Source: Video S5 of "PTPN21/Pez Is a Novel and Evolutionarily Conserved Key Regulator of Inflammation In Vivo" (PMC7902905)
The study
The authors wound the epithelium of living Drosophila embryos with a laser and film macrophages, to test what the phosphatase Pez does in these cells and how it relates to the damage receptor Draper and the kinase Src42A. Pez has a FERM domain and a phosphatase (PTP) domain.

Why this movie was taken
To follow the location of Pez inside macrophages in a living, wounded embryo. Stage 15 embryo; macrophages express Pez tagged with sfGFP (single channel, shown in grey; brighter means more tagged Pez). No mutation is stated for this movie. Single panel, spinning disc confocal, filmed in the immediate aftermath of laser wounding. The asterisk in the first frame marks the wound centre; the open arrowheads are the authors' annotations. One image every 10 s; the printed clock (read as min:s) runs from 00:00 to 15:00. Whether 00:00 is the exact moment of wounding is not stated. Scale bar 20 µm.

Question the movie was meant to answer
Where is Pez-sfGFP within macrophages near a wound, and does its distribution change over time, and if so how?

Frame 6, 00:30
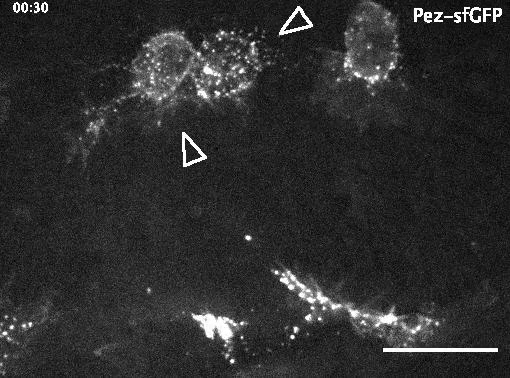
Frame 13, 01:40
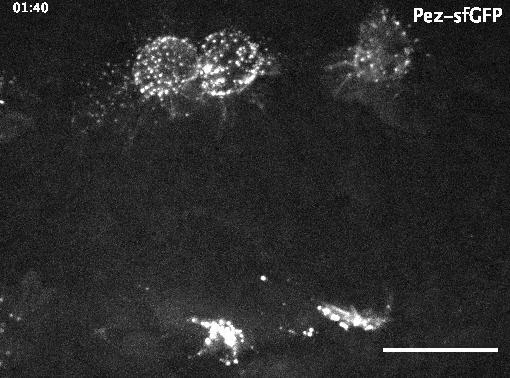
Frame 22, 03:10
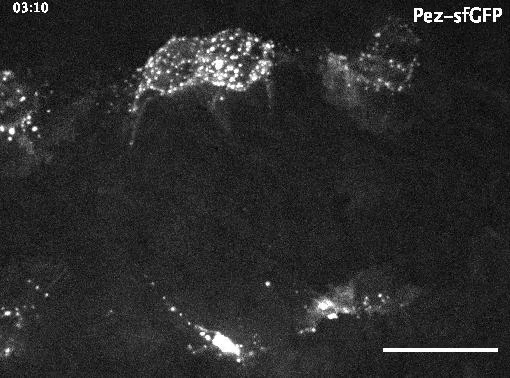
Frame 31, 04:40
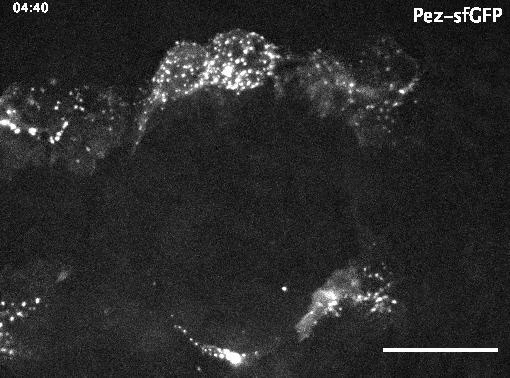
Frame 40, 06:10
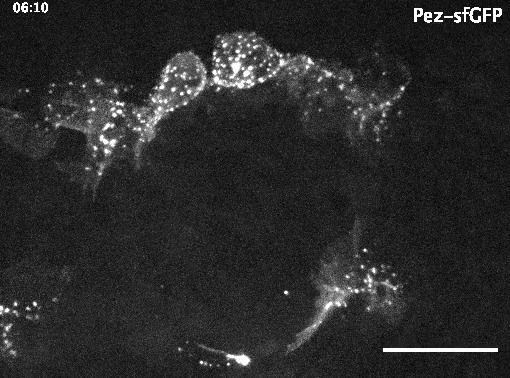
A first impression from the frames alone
A single Pez cluster persists for about 9 min at the end of an initially unseen tether, then is reeled back into the cell. Seen: when the process withdraws, one bright round punctum stays ahead of it. It shifts with the retreating tip, then drifts slowly toward the cell, staying compact. At 08:50-09:10 a fibre visibly ends at it, and by about 09:40 it sits at the cell edge and can no longer be told apart. Most other puncta move and rearrange over this time. Inference: this may be a stable adhesion remnant or a swelling at a retraction-fibre tip, resembling a migrasome, that the cell recovers instead of shedding. A Pez cluster at such a site would suggest some clusters are membrane or adhesion structures and not only internal vesicles.

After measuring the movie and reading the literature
A stranded Pez spot rejoins its macrophage
When one macrophage near a wound pulled back a long arm, a bright spot of the protein Pez stayed out beyond the arm's end for about nine minutes, moving in jerks and pauses, and then ended up back at the cell, although no thread joining it to the cell can be seen for most of that time.

No test in this movie can prove that the spot stayed joined to its cell. That needs a membrane marker and depth, and the tether test I could run was negative for most frames. Everything below rests on one punctum in one cell.

Seen: a wounded-tissue macrophage pulls back an arm ending almost at the wound centre, and its outermost Pez punctum does not go with it. It stays in the empty wound, the only bright spot there at the large steps, and at frame 60, 9.2 min later, is at the cell edge. A fibre ending at it is plain in frames 53-59. The core observation therefore stands.

Two parts change. The journey is not a slow drift: it jumps 4.5 um in one interval, moves away (14-17), approaches (17-25), nearly stops for 170 s, then covers 5.7 um in 80 s. And the tether is inferred. A faint link shows in frame 5, but 0 of 15 frames in 6-20 exceed controls and later hits are few and weak, although planted lines of 8 grey levels were usually found.

The likeliest reading is a process remnant on a thread or thin lamella too dim to see. It began at the tip, was linked at first, and its steps correlate with its own cell (0.38 and 0.60, n=36). That support is weak: with slow trends removed it drops to 0.30 and 0.24, no better in y than for an unrelated region. A control embryo with cytosolic GFP shows the same kind of event: two beads separate from withdrawing processes and move toward the cell body within a few minutes (1 of 2 movies opened). So stranded remnants that return are probably ordinary here and need not involve Pez. The main rival is a fragment cut loose and recaptured; the off-axis jump and missing link favour it, the run toward the cell before visible contact does not. A fixed adhesion is unlikely, since the spot travels 16 um. A migrasome cannot be claimed: it did not grow and is close in size to other puncta.

The paper reports inward flow of lamellipodial Pez puncta at 0.12 um/s, with kymographs of 2.5 min; I found no mention of this punctum. Nearest outside work: migrasomes that form and shrink back in cultured cells, and the Pez orthologue activating a motor that gathers in cell tails. What is left as new is one long-lived Pez spot that rejoins its cell. Its cause, and any role for Pez, are untested.

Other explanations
1. Detached fragment, later recaptured (about 30%). The tip lay by the wound-centre asterisk. FOR: no link detected in most frames, off-axis jump, motion away, fibre appears only after the lamella reached the punctum (frames 50-53), weak detrended coupling. AGAINST: faint link in frame 5; the 5.7 um run in 42-50 came before visible contact while the cell edge hardly advanced.
2. Stable adhesion remnant (about 2%). FOR: 170 s near-stationary. AGAINST: 16 um net displacement in jumps.
3. Migrasome-like swelling (a subtype of the best explanation, about 10% of all). FOR: round, at a fibre end. AGAINST: it was a punctum before withdrawal, did not grow, and its size is near that of other puncta. No membrane or tetraspanin label.
4. Ordinary inward flow of a lamellipodial Pez punctum in an unseen lamella (within the best explanation). AGAINST as a full account: the paper gives 0.12 um/s; here 0.030 um/s net with a long pause.
5. Neighbouring cell's process, identity swap, or artefact (about 8%). AGAINST: unique spot, no matching drift. Depth information is not available in the movie.

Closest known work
Nearest: PMC7902905 (source, opened): same movie; inward-moving Pez puncta and Pez-Draper clusters. Left as new: one punctum that stays out about 9 min after a process withdraws and then rejoins.
PMC9950420 (opened in passages): in cultured NRK cells some migrasomes on retraction fibres form and shrink back. Same: a retraction-fibre structure need not be shed. Differs: dissipates in place; no Pez; in culture.
PMC6584639 (opened in passages): the FERM domain of PTPN21 (Pez orthologue) activates KIF1C, which carries integrins and accumulates in tails of migrating cells. Differs: no PTPN21 punctum on a fibre.
PMC6432709 (opened in passages): lamellipodial bundles and rare filopods of Drosophila macrophages. No Pez.
PMC11081009, PMC12887596, PMC10901363 (abstracts only): retraction fibres left by withdrawn lamellipodia or filopodia; migrasomes in Dictyostelium; PTPN21 FERM structure.
No paper on migrasomes in Drosophila macrophages came up in the searches made, which match titles and abstracts only.

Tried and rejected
First trackers lost the spot because of too small a search radius; repaired. Stage drift and identity swap rejected. Hidden-tether tests with controls and planted lines: only frame 5 clear. Two supposed repeats in this movie were weakened: the spot near the same cell (frames 8-24) is only 1.3-3.4 um from the bright cell, and the bottom cell's spot, 1.3-3.4 um away in frames 44-53, looks isolated later mainly because that cell fades; I do not count them. Speed of the group of puncta crossing the wound at frames 64-72 was not obtained, links ambiguous. A check failed; replaced by checks. Stable adhesion rejected. In mmc4 the frames before 14 of the first bead and all of a third candidate are not trusted, because the tracker switched objects.

